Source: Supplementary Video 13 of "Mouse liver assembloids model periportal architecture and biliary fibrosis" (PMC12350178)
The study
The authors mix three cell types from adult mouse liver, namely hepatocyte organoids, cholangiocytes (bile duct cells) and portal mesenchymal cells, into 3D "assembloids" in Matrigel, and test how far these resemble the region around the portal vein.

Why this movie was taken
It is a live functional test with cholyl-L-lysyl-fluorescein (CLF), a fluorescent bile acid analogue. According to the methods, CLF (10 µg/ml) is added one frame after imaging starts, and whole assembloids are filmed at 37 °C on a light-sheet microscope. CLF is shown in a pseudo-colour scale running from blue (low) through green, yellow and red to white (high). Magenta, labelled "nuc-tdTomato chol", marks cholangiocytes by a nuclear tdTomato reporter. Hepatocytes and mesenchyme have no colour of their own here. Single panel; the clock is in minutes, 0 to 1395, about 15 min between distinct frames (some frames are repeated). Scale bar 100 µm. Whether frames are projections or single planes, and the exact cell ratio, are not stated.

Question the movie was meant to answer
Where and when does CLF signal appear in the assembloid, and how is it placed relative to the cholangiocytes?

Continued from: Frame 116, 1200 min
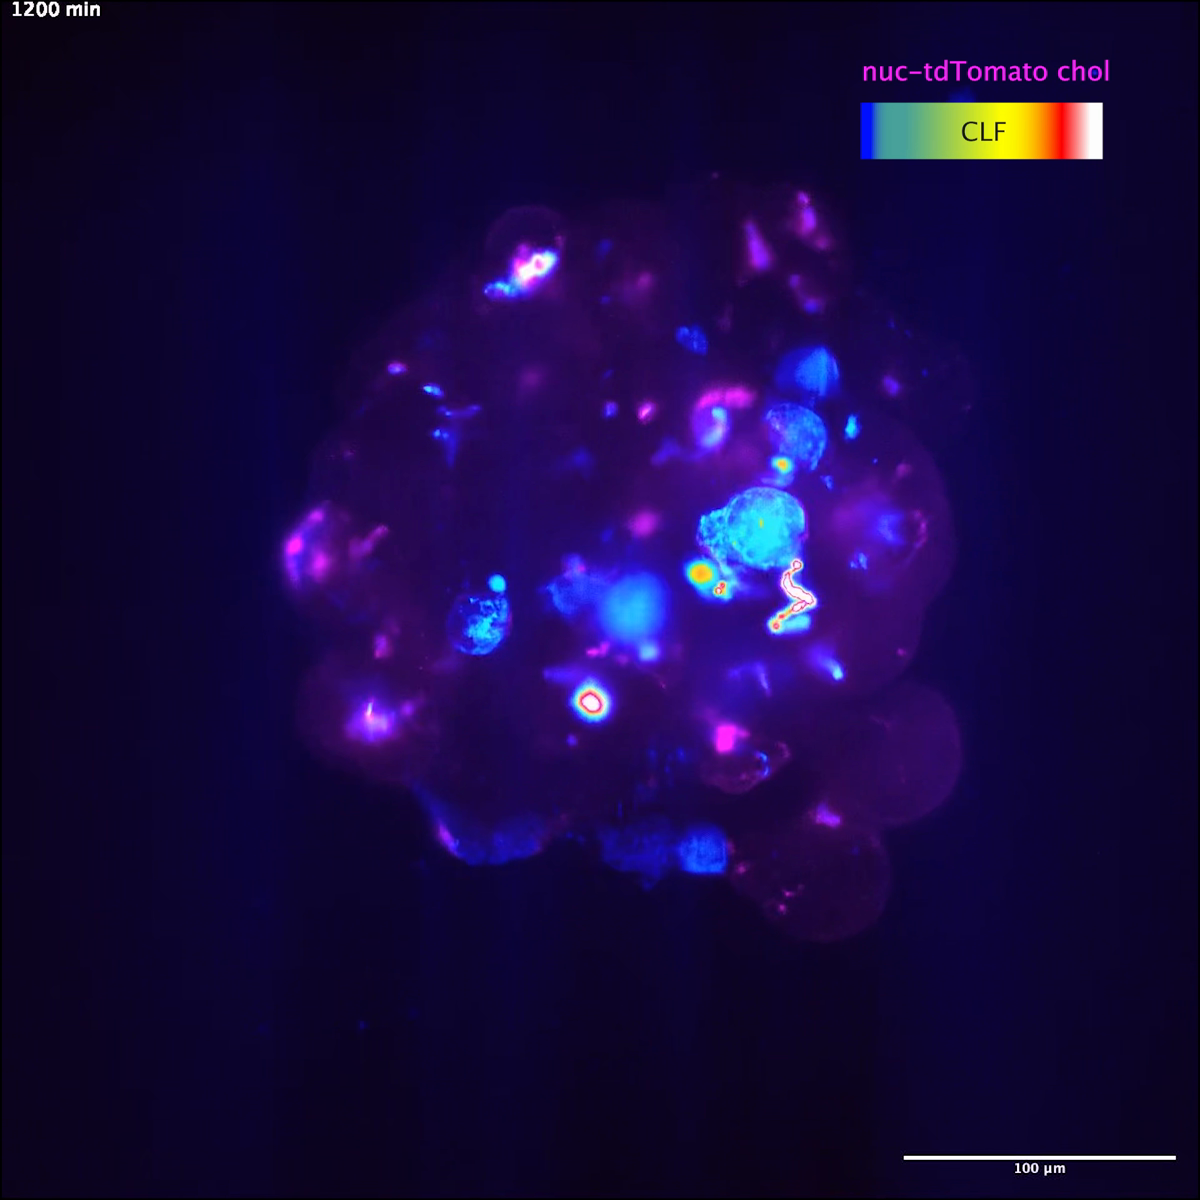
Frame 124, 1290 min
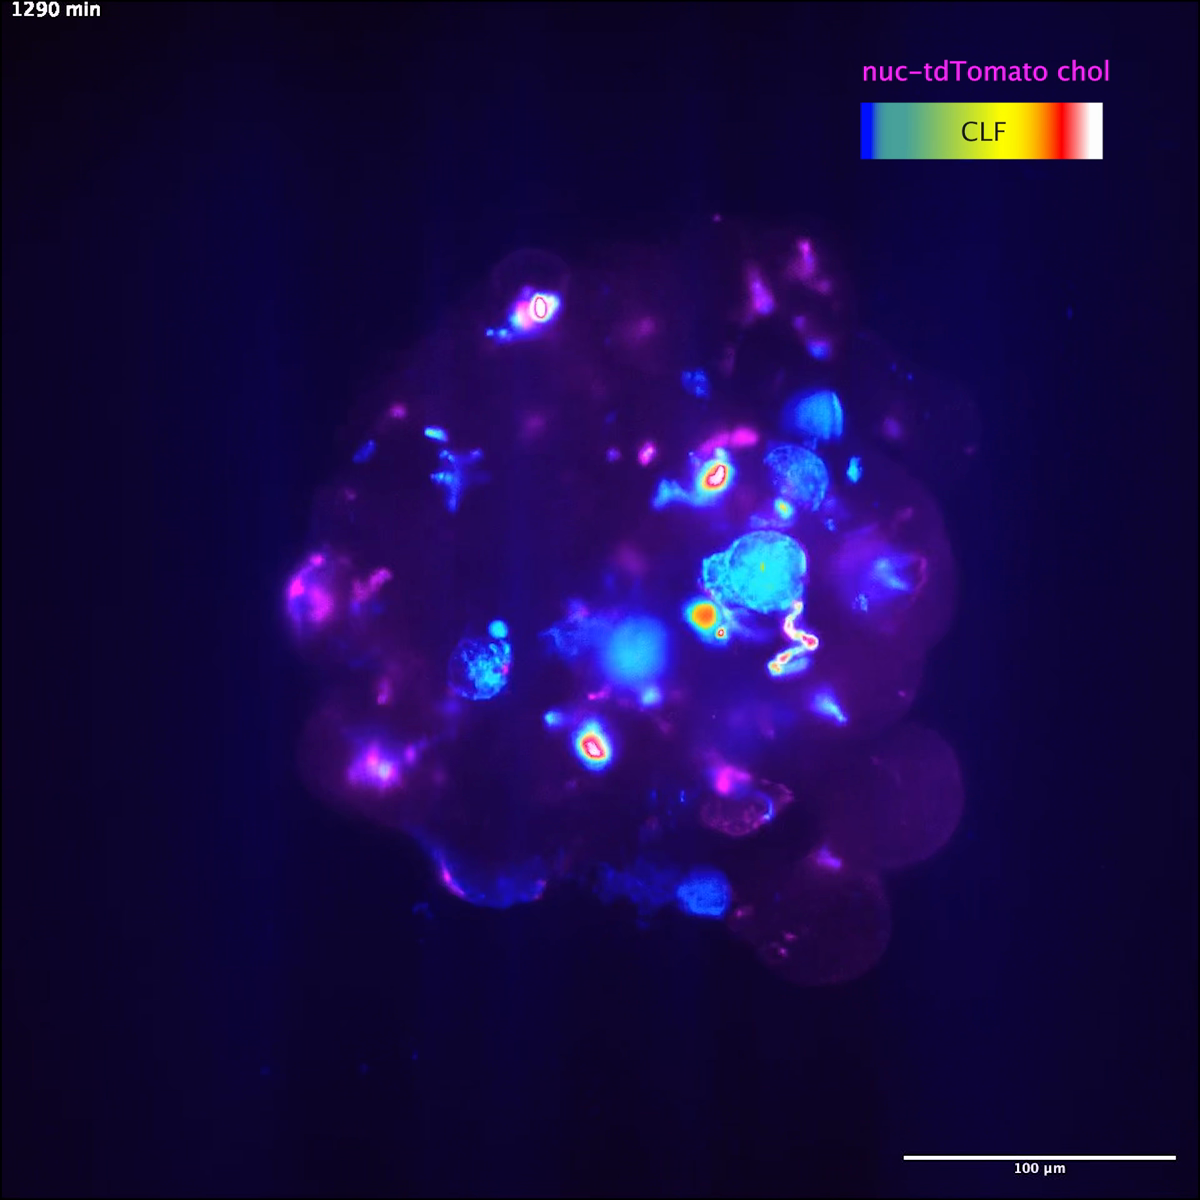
The CLF compartment among the cholangiocytes now fills strongly, the clearest bile acid build-up beside them so far. The curved strand brightens steadily from 1215 min and saturates in a core about 6 µm across by 1275–1290 min, while a short branch running away from the tdTomato nuclei strengthens with it. A gradual rise over more than an hour suits hepatocyte export into a sealed lumen, perhaps a canaliculus ending at a duct-like space or one whose outlet has closed. It far exceeds the earlier fork at this contact, but the nuclear marker still cannot show whether cholangiocytes line the lumen.

The small spot beside the granular body fades in one step by 1215 min, then regains most of its CLF by 1260–1290 min, rising alongside the strand. No CLF path joins the two, so transfer is unproven. The granular body and patch hardly change, and the bent canaliculus-like structure narrows slightly, so the gain is local. Steady drift, and the fading of an isolated cholangiocyte nucleus near the group, leave a depth contribution possible. The two-lobed edge structure also gains a saturated core; its arm dims at 1215 min and recovers.

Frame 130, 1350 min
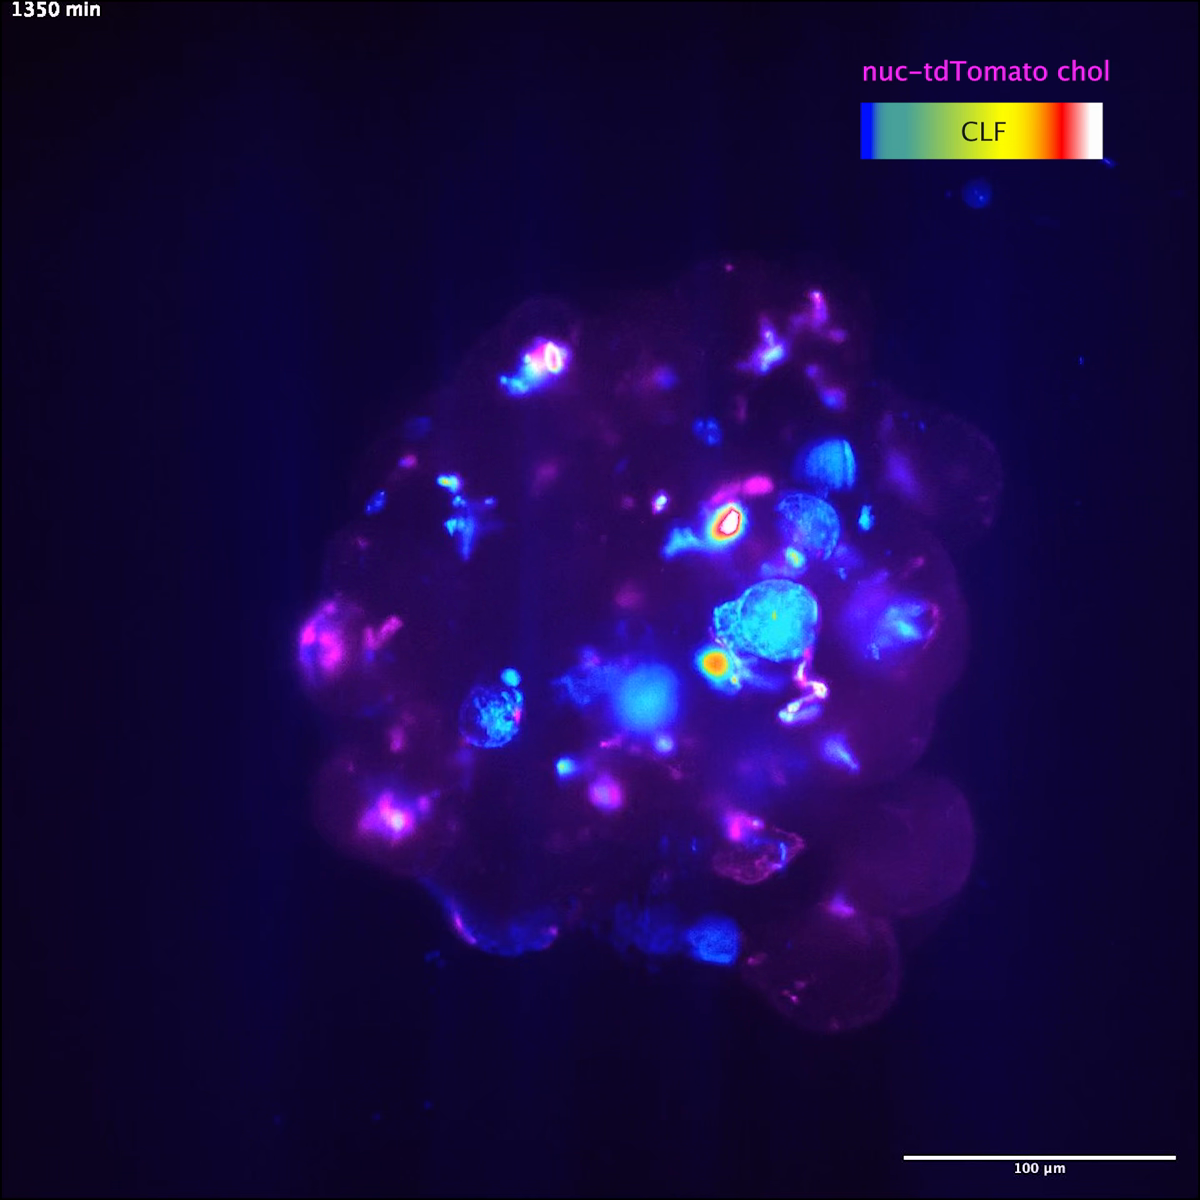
Hepatocyte lumens are now emptying at two different speeds while the compartment beside the cholangiocytes keeps its bile acid. The compact spot below the blurred central domain, filled over several hours, loses most of its CLF between 1290 and 1305 min, then fades to mainly tdTomato-channel signal by 1350 min. Rupture or contraction of an overfilled lumen would fit, but a nearby patch dims in the same step and an isolated cholangiocyte nucleus near the main group continues to fade, so a depth shift remains possible. A small companion spot brightens modestly and may have received some CLF, but no link is visible and the central domain does not gain. The bent canaliculus-like structure instead loses CLF gradually, to a minimum at 1335 min, again leaving its tdTomato-channel trace, and starts to refill by 1350 min; slow leakage, drainage or reduced supply would fit the fall.

Among the cholangiocytes, the saturated core widens from about 6 to 8 µm and its short branch persists, supporting continued export into, or retention within, a closed compartment rather than free outflow. No duct lumen visibly fills beyond it. Far-edge branches regain CLF as the assembloid drifts about 18 µm, so depth may contribute there.

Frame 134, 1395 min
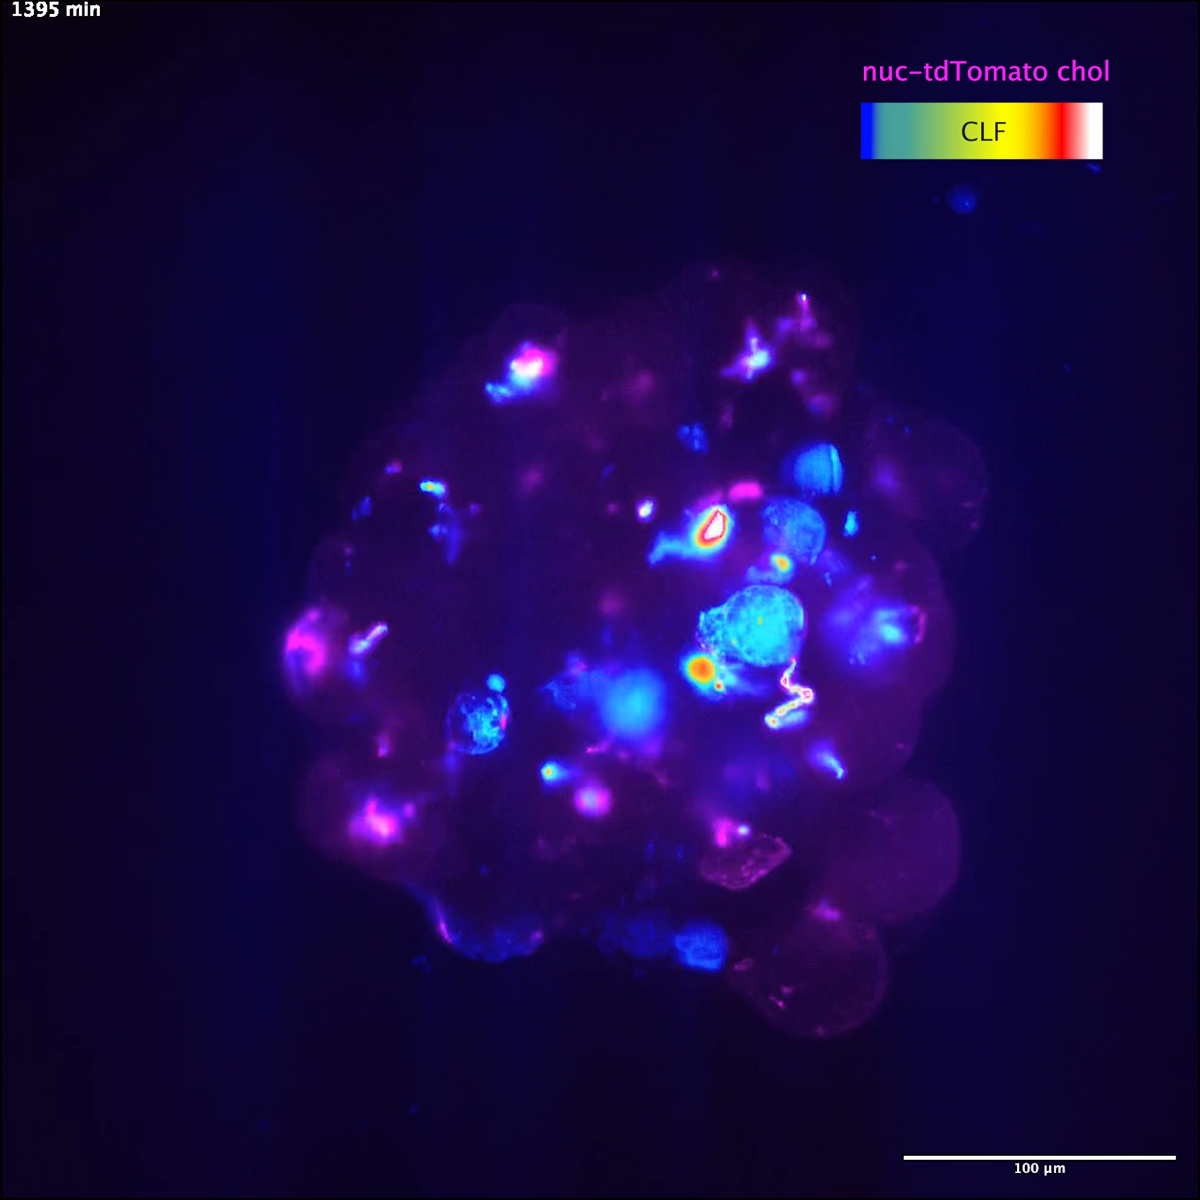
Hepatocytes are probably still exporting CLF 23 hours in: the bent canaliculus-like structure refills stepwise, first as bright beads by 1365 min, then as an almost continuous saturated stretch by 1395 min. This makes reduced dye supply, one of my 1350 min explanations, less likely for its earlier fading. The small spot beside the granular body and the companion spot below the central domain also gain CLF. The two-lobed edge structure instead loses its saturated core within one 15-minute step, by 1365 min, so lumens still fill and empty separately. Slow drift could contribute.

Beside the tdTomato nuclei, the saturated core persists and lengthens slightly with its short branch, which fits bile acid retained in a closed compartment. The granular patch and granular body do not gain from it.

Over the whole recording, CLF appears early in many small compartments. It is seen next to cholangiocytes from the first hour, as a branched process and a haze that later faded, then as a fork and strand, but it saturates there only late. This supports hepatocyte secretion and close contact, but not proven flow into a cholangiocyte-lined duct.

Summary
In liver, hepatocytes take up bile acids and pump them into canaliculi, which drain into cholangiocyte-lined ducts. CLF, which enters by OATPs and not NTCP [PMC12169615], tests that route here. At 0 min, a loose group of tdTomato nuclei lies beside a faint granular body, and several structures already give signal, probably autofluorescent lumens or debris. By 30–75 min, narrow branched structures and wider compartments brighten, as expected if hepatocytes take up CLF and export it. The granular body and the total signal plateau by about 120 min, while small lumens keep changing independently. The bent canaliculus-like structure loses CLF around 60, 225, 420, 480–495, 930 and 1335 min and refills each time, so export probably continues for 23 hours. Among the cholangiocytes, a rounded haze strengthens to 135–150 min and then fades steadily to a remnant by 285 min. A CLF fork appears by 345–420 min, strengthens to about 660–690 min, shrinks to a strand, and comes and goes until about 945 min. From 1215 min this compartment fills, saturating by 1275–1290 min and persisting to 1395 min. Drift leaves depth shifts as a partial alternative throughout.

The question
The movie answers this partly. When and where are fairly clear: CLF rises across the assembloid by 30–75 min in many separate compartments, most of them away from the main cholangiocyte group (375 and 555 min frames). Placement beside cholangiocytes is also visible: a branched process touches the group by 75 min, a fork touches tdTomato nuclei at 555 min, a strand lies between them at 1050 min, and a saturated core with a short branch abuts them at 1395 min. Delivery into a duct is not shown here. The nuclear marker does not outline a lumen, no moving CLF front or continuous path appears, and adjacency could partly be overlap in depth. The paper's companion movies help. In Video 12, with a membrane marker, a compartment within the cholangiocyte structure fills, empties by about 440 min and fills again, so pulsed filling there is possible. In Video 3, hepatocyte organoids alone fill small compartments by 30 min, so that step needs no cholangiocytes. In Video 14, where cholangiocytes sit outside the hepatocyte mass, CLF enters the hepatocyte part but not the cholangiocyte part. There is no transport-inhibitor control in this movie.

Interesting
1. The bent structure empties and refills at irregular intervals, often while its neighbours barely change. This could be canalicular contraction or transient junction leakage. I am moderately confident that the loss is real. In HepaRG hepatocytes, canaliculi open and close every 20–30 min [PMC4867683], too fast for 15 min sampling to follow. Faster volumetric imaging with F-actin and ZO-1 reporters, with and without a ROCK or myosin inhibitor, would separate these.

2. The strongest filling beside the cholangiocytes comes only after about 20 hours, in a core that widens from about 6 to 8 µm. An outlet may have closed, or a canaliculus may have newly joined or sealed there. My confidence in the cause is low. Photobleaching the core would test supply and exchange; EpCAM or KRT19 staining would show whether cholangiocytes line it, and BSEP or MRP2 would mark canalicular membrane.

3. Signal in the tdTomato channel rises throughout the recording, in canaliculus-like structures and more faintly across the whole assembloid, though the reporter should be nuclear. It rises even in edge cells with almost no CLF, and persists when the bent structure loses CLF (930 min), so CLF bleed-through is unlikely as the main cause. Autofluorescence or released tdTomato are possible. I am sure of the pattern, unsure of its source. Assembloids without the reporter or without CLF, plus spectral imaging, would tell.

